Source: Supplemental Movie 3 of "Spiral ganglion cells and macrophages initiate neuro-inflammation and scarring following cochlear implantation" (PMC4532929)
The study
The authors model the trauma of inserting a cochlear implant electrode and study the inflammatory and wound-healing responses, using neonatal rat cochlear explants and implanted adult mice.

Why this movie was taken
It is the electrode insertion trauma (EIT) group, without dexamethasone; other movies show undamaged and EIT plus dexamethasone groups. A 0.2 mm fishing line was pushed three to four times into cochleae of 3-4 day old Sprague Dawley rats; organ of Corti with lateral wall was then explanted. Spleen leukocytes enriched for monocytes, labelled with QTracker 655 (presumably the red signal), were added. The grey image is presumably transmitted light. TrackMate overlay: magenta circles are detected cells; line colour gives speed, dark blue slow to red fast (3.2 µm/s). Single panel, 20x confocal. Images were taken every 15 s for 20 min, but the file has 41 frames, so the interval per movie frame is unsure. No clock. Scale bar 100 µm according to the caption.

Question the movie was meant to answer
How do leukocytes move and distribute, over time, around and on injured cochlear tissue?

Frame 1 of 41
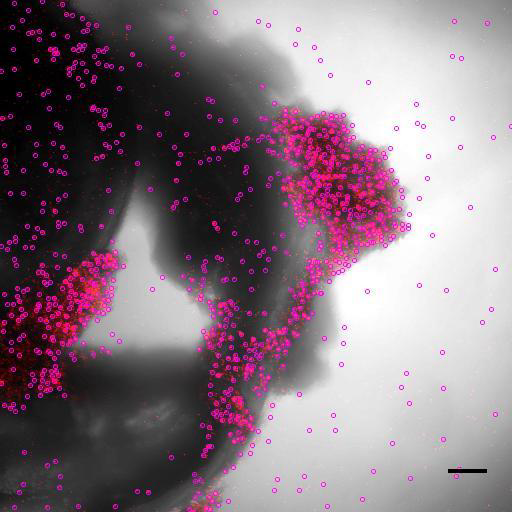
A neonatal rat cochlear explant, organ of Corti with its lateral wall, lies injured in culture with spleen leukocytes enriched for monocytes added to it. In the intact ear, the organ of Corti's hair cells and supporting cells turn sound into nerve signals, while the lateral wall sustains the ionic environment they need. From other work, damaged cells release danger signals such as ATP, and stressed lateral-wall fibrocytes can make the monocyte attractant CCL2 (PMC2988798); monocytes follow such cues, attach, clear debris and can drive inflammation and scarring. The experiment asks whether tissue injured by the fishing line gathers and holds such cells.

Already the leukocytes are very unevenly distributed. QTracker-labelled cells fill a ragged lobe at the explant's outer edge, continue in a band down that margin, and crowd both flanks of the triangular gap, whereas the surrounding medium holds only scattered cells. The lobe is so completely filled that it may be partly a clump of leukocytes rather than tissue. The gap need not be the wound either: the undamaged explant filmed for this study also has an opening with leukocytes crowded along one side. The crowding fits early chemoattraction and adhesion, though cells could equally have settled or been trapped on rough surfaces. The deepest part of the crowded flank glows dimly and diffusely, so more cells probably lie there outside the plane of focus. No tracks exist yet, so motility is unknown.

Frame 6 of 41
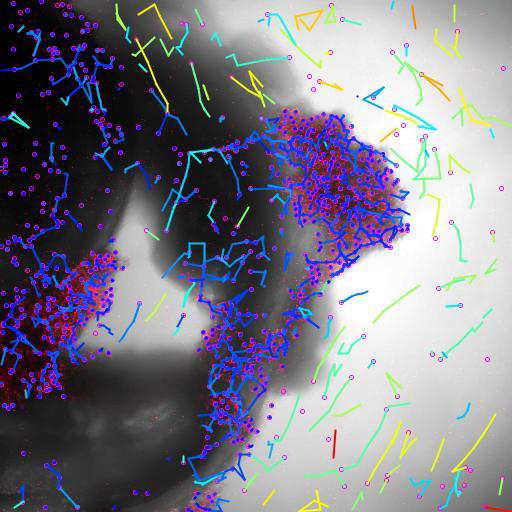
The injured explant is holding its leukocytes rather than visibly gathering more. The masses on the outer lobe and along the margin keep their positions and outlines, and even the cell-by-cell QTracker pattern inside them barely changes over this interval, while the sparse cells in the medium are replaced by others within one frame. That contrast fits cells adhering to tissue, probably through integrins binding adhesion molecules or exposed matrix, though packing could restrain them too. The jagged tracks inside the masses are therefore mostly the software switching between neighbouring cells, not cells shuffling about.

The fast tracks are unlikely to be crawling. Patrolling monocytes on vessel walls crawl at about 9-36 µm/min, or 0.15-0.6 µm/s (PMC5742122), whereas frames here are 15 s apart and some steps span several cell diameters. Loose cells are probably drifting with the medium, and where the tracks reverse sharply the software is probably joining different cells. The tracks show no consistent convergence on the tissue, so this interval supports retention but does not demonstrate chemotaxis.

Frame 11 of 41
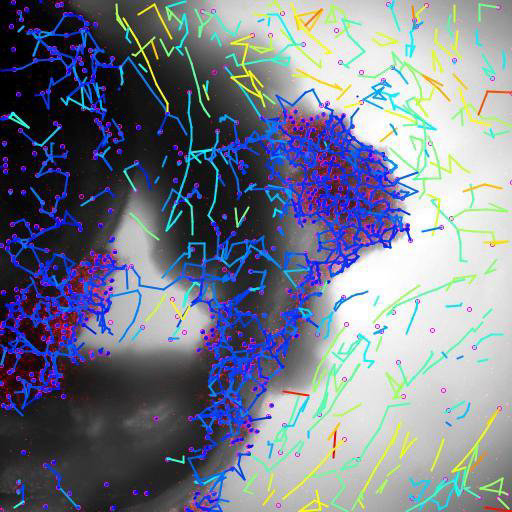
The injured explant still retains its leukocytes without clearly collecting more: the masses on the lobe, along the margin and at the gap's border keep their extent. The thicker web of lines is not rising motility, because old tracks remain drawn as new ones are added. Only the deeper part of the crowded flank gains QTracker signal. It glowed dimly there before, so cells already present are probably coming into focus, although new arrivals cannot be excluded.

Some loose cells do travel. Over the tissue between gap and lobe, several cells successively move the same way, past the level of the gap's narrow tip, in even steps of about 30 µm per 15 s, or 2 µm/s by the scale bar. Such shared, steady motion at several times the crawling speed of monocytes means a local current is carrying unattached cells above the explant. These fast tracks are real drift, unlike the zigzags. A line now bridging the gap could be one crossing cell or joined neighbours, so it is weak evidence of exchange.

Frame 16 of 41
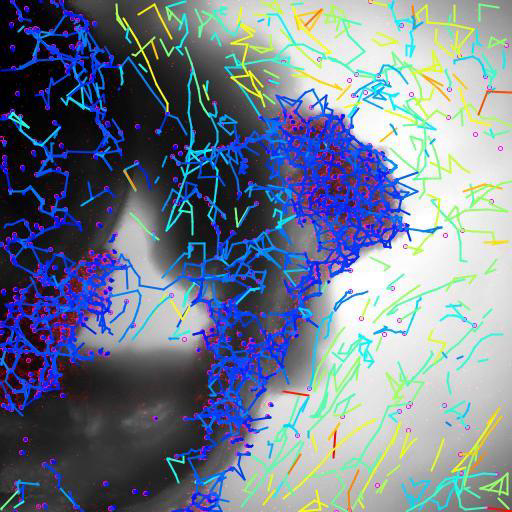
The injured explant still holds its leukocytes in place, with no proven new recruitment. The masses on the lobe and down the outer margin keep their extent, and many isolated cells over the tissue leave only tiny tails, so crowding alone probably does not explain their slowness; adhesion, or simple resting on the surface, must contribute. The deep part of the gap's crowded flank goes on brightening, while the outer rim of the explant grows blurrier and the gap's base sharper. The plane of focus is moving through the tissue, so this brightening cannot be counted as arrival.

Loose cells pass by. One cell travels from the notch below the lobe, down beside the margin, at about 1.9 µm/s, too fast for ordinary monocyte crawling, so closeness to injured tissue did not capture it. At the same time, a cell over the tissue past the gap's tip glides steadily the opposite way at about 1.5 µm/s. Opposite courses on the two sides suggest fluid circulating around the explant rather than one attractant source. Near the gap's tip, a fast step retraces an earlier line, more likely a linking error than a cell reversing. Chemotaxis remains undemonstrated.

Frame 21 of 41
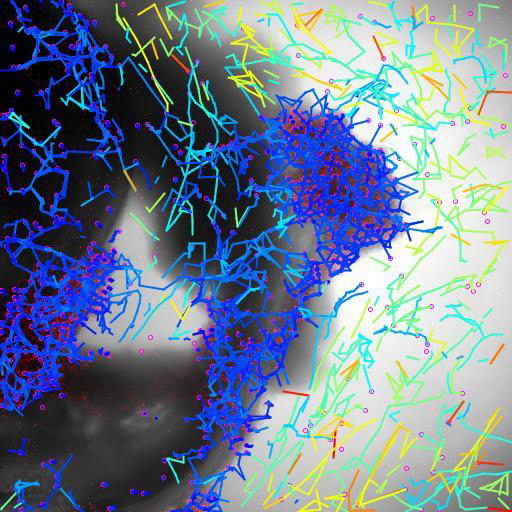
The injured explant keeps its attached or trapped leukocytes while loose cells move through the space between its edges. The masses on the lobe and down the outer margin hold their extent, with no net gain. A faint QTracker speckle now shows in the tissue along the gap's base, and the deep part of the crowded flank is brighter again. Both places are coming into sharper focus, so these are probably cells that were already there.

Inside the gap, several cells shift in small, fairly even steps, leaving the more crowded flank behind and heading toward the opposite flank and the narrow tip. At about 1.1-1.5 µm/s they are slower than many in the open medium but still beyond monocyte crawling, so a current slowed by the sheltering tissue is the likeliest cause. Beyond the tip, the cell already gliding over the tissue continues in a nearly straight line without stopping, which extends the same stream. Below the lobe, a slow cell moves at roughly 0.7 µm/s along the lobe's lower edge, keeping a nearly constant distance. It neither approaches nor leaves the tissue, so even slow movement does not show attraction.

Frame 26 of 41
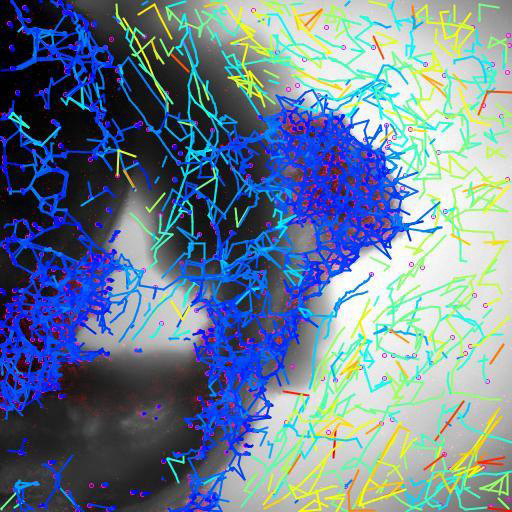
The injured explant keeps its lobe and margin masses unchanged, while the gap acts as a channel that loose cells pass through. Near the gap's closed base one cell barely advances at first, then edges toward the narrow tip. Beside the tip, two cells in succession take longer steps along much the same course, out of the gap and over the neighbouring tissue, with no sign of stopping there. Farther on, the cell gliding past the tip has now crossed about 300 µm of tissue since it set out, at a steady pace and without pausing. Different cells moving slowly deep in the gap and faster near its outlet suggest fluid, sheltered at the base, carrying them along; guided crawling would not reach these speeds, though a chemical gradient could still act on cells that touch the tissue.

The QTracker speckle along the gap's base strengthens a little as that edge keeps sharpening, so it still reads better as cells coming into focus than as arrivals. Below the lobe, the slow cell continues alongside the lower edge. Injured tissue probably holds cells by local adhesion, but contact does not guarantee capture, and no long-range recruitment is evident.

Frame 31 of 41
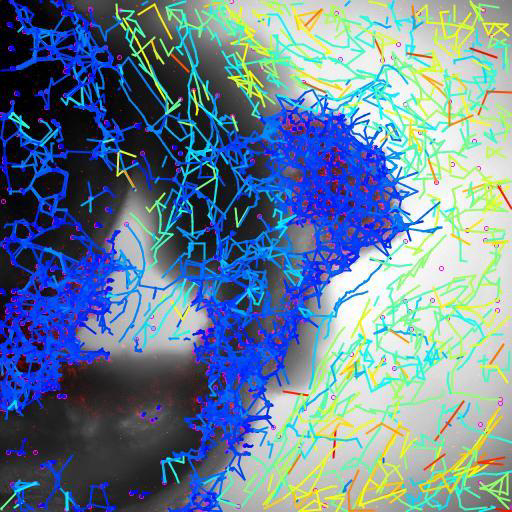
The injured explant keeps its leukocyte masses on the lobe and margin without gain or loss, so retention still dominates. The QTracker speckle along the gap's base is now clear, forming a diffuse arc with a few distinct cells along its deeper edge. The tissue there has come into better focus while the lobe has blurred, so the arc probably consists of cells present earlier below the plane, although some may have arrived.

Within the gap, one cell glides from the middle toward the narrow tip in even steps, then bends toward the edge of the tissue above the crowded flank. It moves about 26 µm every 15 s, more than two cell diameters, or 1.7 µm/s. That is several times faster than monocytes crawl, so the smooth arc reports a current curving in this sheltered space, and shows that the stream also reaches the crowded side. The cell has not attached.

Below the lobe, the slow cell reaches a point close to the lobe's lower edge, where its track ends. It has skirted the tissue, consistent with flow deflected around the lobe or contact-guided movement.

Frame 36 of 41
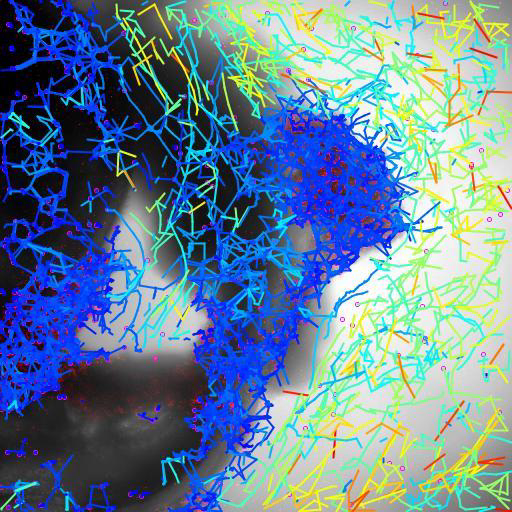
The injured explant keeps its lobe and margin masses without gain or loss, while loose cells continue to pass through and over it. The cell curving through the gap crosses onto the tissue above the crowded flank. Its track stops lengthening there, but the labelled cell is still visible and glides on over the tissue, away from the gap. Contact with this border therefore did not capture it; the software merely lost it against the dark tissue.

Another cell leaves the gap on the opposite side and crosses onto the neighbouring tissue. Above the gap, a cell near the lobe's inner side travels steadily away from the lobe over several frames, alongside older tracks, at roughly 2-3 µm/s. These courses fan apart but share one general direction over the explant, from the gap's base past its tip, as expected of one broad current dividing around the tissue. A single attractant source would draw cells together instead, although local cues could still act after contact.

The QTracker arc along the gap's base strengthens further as that tissue sharpens. Local holding remains better supported than long-range recruitment.

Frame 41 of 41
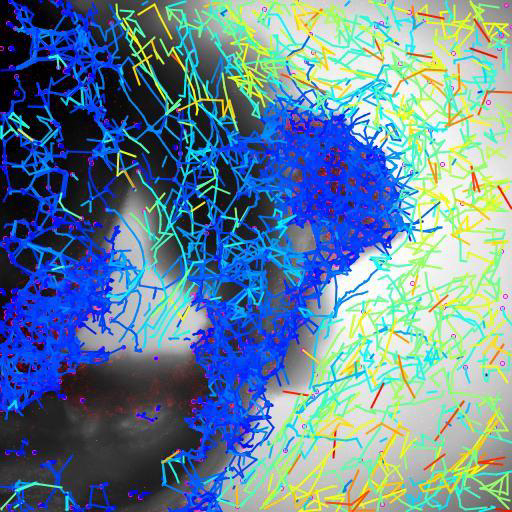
Loose leukocytes are still carried through the gap in the injured explant, and the lobe and margin masses end the movie where they began. Cells follow each other along the gap's edge toward its narrow tip in even steps of about 25 µm per 15 s, or 1.6 µm/s; the leader passes the tip and moves onto the tissue beyond, where another cell travels ahead in nearly the same direction. This procession, too fast for crawling, supports a gentle, sustained current. The cell that crossed above the crowded flank slows but keeps moving. Near the lobe's inner side, a fast track with sharp turns probably links different cells.

Over the ten minutes shown, leukocytes stay on the lobe and outer margin without net gain, and the lobe keeps most of its cell-by-cell pattern, so these cells are held rather than migrating. Local adhesion, probably helped by settling and crowding, explains this best. QTracker signal has appeared along the gap's base and filled in the deep part of the crowded flank, but both regions came into focus meanwhile, so recruitment there is possible and unproven. Retention cannot be attributed to injury: the undamaged explant also holds dense, lasting masses of leukocytes while cells in its medium make the fast tracks.

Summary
Injured cochlear tissue holds leukocytes on its borders while loose cells are carried past. From other work, damage signals, chemokines and adhesion molecules can recruit and anchor monocytes. Here QTracker-labelled cells already crowd the outer lobe, margin and both gap flanks at frame 1, which matches a point about five minutes into the raw image series (Supplemental Movie 4); frames are 15 s apart, so the movie lasts ten minutes. The lobe and margin keep the same labelled area throughout (frames 1-41), and the lobe keeps most of its cell-by-cell pattern, so the jagged slow tracks inside it are mostly linking errors between stationary cells.

Loose cells move in steady streams over the tissue (frames 6-26), through the gap (frames 16-41) and, in the opposite direction, beside the outer margin (frames 11-16). Their 1-2 µm/s exceeds the 0.15-0.6 µm/s of crawling monocytes (PMC5742122), so a current carries them. One cell crosses from the gap onto the crowded flank's tissue and glides on uncaptured (frames 31-41).

QTracker signal appears along the gap's base (faint at frame 21, clear by 31) and fills the deep part of the crowded flank. Meanwhile the base sharpens and the lobe and outer rims blur, so a moving focal plane probably reveals cells already there.

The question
Partly answered. Distribution: leukocytes sit on the lobe, outer margin and gap flanks from frame 1 and stay there (frames 1-41). Movement: held cells are nearly stationary, and loose cells pass in streams without converging on the tissue. The movie shows retention and drift, but not chemotaxis, and slow recruitment at the gap's base or deep flank cannot be separated from the focus change. It also cannot tie retention to injury: the wound is unmarked, and the undamaged explant (Supplemental Movies 1 and 2) likewise holds dense, lasting masses, with fast tracks mainly in its medium.

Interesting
1. The lobe's leukocytes are locked in place: their pattern stays recognisable after ten minutes, while cells in the medium are replaced within one frame. The immobility is nearly certain; whether integrin adhesion, clumping or simple settling causes it is not. Test by blocking integrins, adding inert beads of the same size and washing gently.

2. The gap's base looked bare at frame 1 but shows a labelled arc by frames 31-41 as it comes into focus. Apparently empty borders may therefore be populated out of plane, and a claimed preference for some surfaces is unsafe. I am fairly confident that focus contributes and unsure whether cells also arrived. Test with z-stacks and a focus lock.

3. Loose cells repeat the same routes through the gap and past its tip (frames 16-41), while cells beside the margin go the other way (frames 11-16). Flow around the explant may decide which borders cells reach, mimicking or hiding chemotaxis. I am confident about the drift, less so about its effect on where cells settle. Test with co-added beads and a sealed, temperature-stable chamber.

